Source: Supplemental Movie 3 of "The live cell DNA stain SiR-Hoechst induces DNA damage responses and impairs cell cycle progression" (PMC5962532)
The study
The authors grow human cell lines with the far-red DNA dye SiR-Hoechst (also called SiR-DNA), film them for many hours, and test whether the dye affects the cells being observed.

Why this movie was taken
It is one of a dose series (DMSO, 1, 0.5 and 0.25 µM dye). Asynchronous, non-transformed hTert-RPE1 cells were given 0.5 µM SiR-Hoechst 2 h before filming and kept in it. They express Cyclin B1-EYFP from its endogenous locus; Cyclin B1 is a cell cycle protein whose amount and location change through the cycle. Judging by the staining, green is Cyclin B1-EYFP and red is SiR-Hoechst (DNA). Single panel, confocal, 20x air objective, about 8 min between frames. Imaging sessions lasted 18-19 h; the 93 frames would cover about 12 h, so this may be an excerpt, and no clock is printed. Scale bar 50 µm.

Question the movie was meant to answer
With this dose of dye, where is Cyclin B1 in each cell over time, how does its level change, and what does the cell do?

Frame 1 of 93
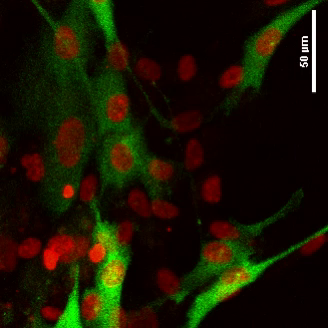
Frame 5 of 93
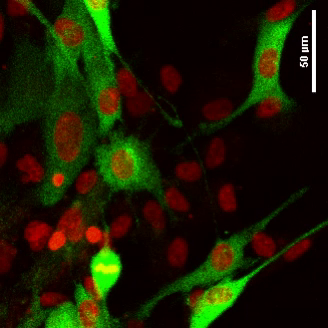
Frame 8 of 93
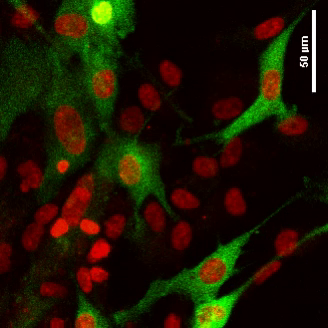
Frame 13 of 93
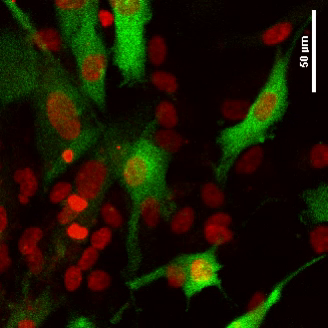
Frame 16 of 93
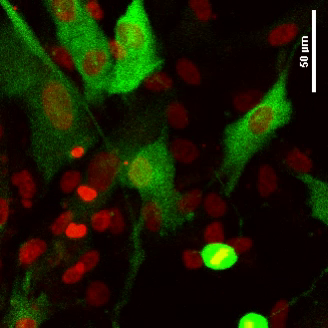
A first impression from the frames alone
Fates switch with time: early divisions, later withdrawal. Seen: clear divisions occur by about frame 31, whereas at least four cells lose Cyclin B1 without mitosis between about frames 48 and 87. Cells still contain Cyclin B1 late, so the field has not run out of G2-like cells. Inference: cells past a late-G2 commitment point escape, while those in S or earlier G2 acquire damage. Cumulative light or slow dye loading would give the same pattern.

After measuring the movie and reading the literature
Early divisions, later Cyclin B1 loss, already reported
In one small field of dye-treated cells, seven of seven visible divisions fell in the first third of the movie and four tracked cells later lost Cyclin B1 without dividing, a slowing that the source paper already plots and explains and that this field probably exaggerates.

Cyclin B1 accumulates in G2 and is destroyed either at anaphase or, in damaged RPE1 cells, slowly without mitosis. The reader saw the first fate early and the second late at 0.5 µM SiR-Hoechst.

What counts against a clean switch comes first. Dividing by the number of strongly positive nuclei, seven early divisions against none in frames 32-60 gives P=0.027, but 0.104 with one probable late division outside the crop and 0.213 with only the three divisions wholly inside it. Candidates fall from about six per frame to nearly none at frames 61-80, contrary to the reader. And in two of four withdrawing cells Cyclin B1 is already more nuclear than cytoplasmic by frames 17 and 33, while neighbours divide; the late timing is partly the length of that process.

What is seen: seven of seven visible divisions fall by frame 31, and no mitotic plate appears in the crop afterwards. Four tracked cells lose Cyclin B1 over many frames without dividing, between about frames 48 and 85. A dividing neighbour, for comparison, drops from 252 to about 17 in one frame. Near frame 60 a bright cell at the top edge probably divided out of view.

In other movies the pattern recurs partly in one of three: 1 µM shows early divisions, one later division and one clear withdrawal. At 0.25 µM, two divisions are early and eight late; DMSO cells divide throughout.

The cause is untested here. No marker reports phase, and dye is never separated from light. The paper supplies the explanation: the effect is strongest after 4 h because cells already in G2 proceed, its model assumes damage in S phase, and its dose curves part at about 4 h. Those curves also show continued mitotic entry at 0.5 µM to 18 h, so this crop exaggerates the slowing. Dye without imaging raises G2-type nuclear Cyclin B1, and stronger light reduces division further. The reader's late-G2 commitment point and new damage in early G2 go beyond both movie and paper; slow loading is not excluded. Etoposide-treated RPE cells show the same exit.

One loose end: one of four cells empties without clear nuclear accumulation. That is too little for a new fate.

Verdict: observation partly confirmed, explanation partly supported, already in the source paper.

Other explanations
1) Small, depleted, cropped field: contributes, about 60%. For: candidates fall from about 6 to near 0 per frame after f60; a probable division lies just outside; with only wholly in-frame divisions the decline is not distinguishable from chance (3 versus 0, P=0.213). Against: 128 candidate-frames remain in f32-60 with no visible division.
2) Cumulative light: contributes; as sole cause about 5%. For: Supp. Fig. 2, DMSO cells divide less at 190 than 86 µW. Against: dye lowers mitotic entry at both powers; Fig. 3 has no imaging.
3) Slow dye loading: about 10% as main cause. Not excluded; against, 2 h of loading and stained nuclei at f1.
4) Bleaching or focus loss for the four losses: below 3%; neighbours stay bright.
5) Missed division in A-D: below 3%; single nuclei are followed through gradual loss, D least securely because it reaches the edge.

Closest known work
PMC5962532 (source, opened) is nearest: same cells, dose, slowing and explanation; only a withdrawal-time distribution and phase staging are missing. PMC5418196 (opened, passages): RPE Cyclin B1-eYFP cells with etoposide import then degrade Cyclin B1 only after S phase; translocation marks exit, with a delay set by phase at damage; agent differs. PMC12316910 (opened, passages): RPE1 G2 damage causes mitotic bypass through p21 and cyclin destruction; agent (neocarzinostatin) differs. PMC10509460 (opened, passages): dose-, time- and light-dependent harm from SiR-DNA, measured as anaphase bridges. PMC4600740: seen only as a search result. Left as new: nothing in the main claim.

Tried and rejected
Equal-rate tests: outcome depends on which divisions count, so not used as proof. Movie 4 test: no decline (P=0.682 for at least 2 early of 10). Drift test returned zero, probably locked on the scale bar. First seeds for B and F failed, re-seeded. Tracks swap cells in places (A before f17, D before f13, C after f65); only stretches agreeing with the image sheets are used. The red-green object at f90-93 is an interphase nucleus with overlying debris. U2OS movies not opened: the paper reports no such exit in them. Cannot be run here: phase staging, dye without light, fate in uncropped fields.

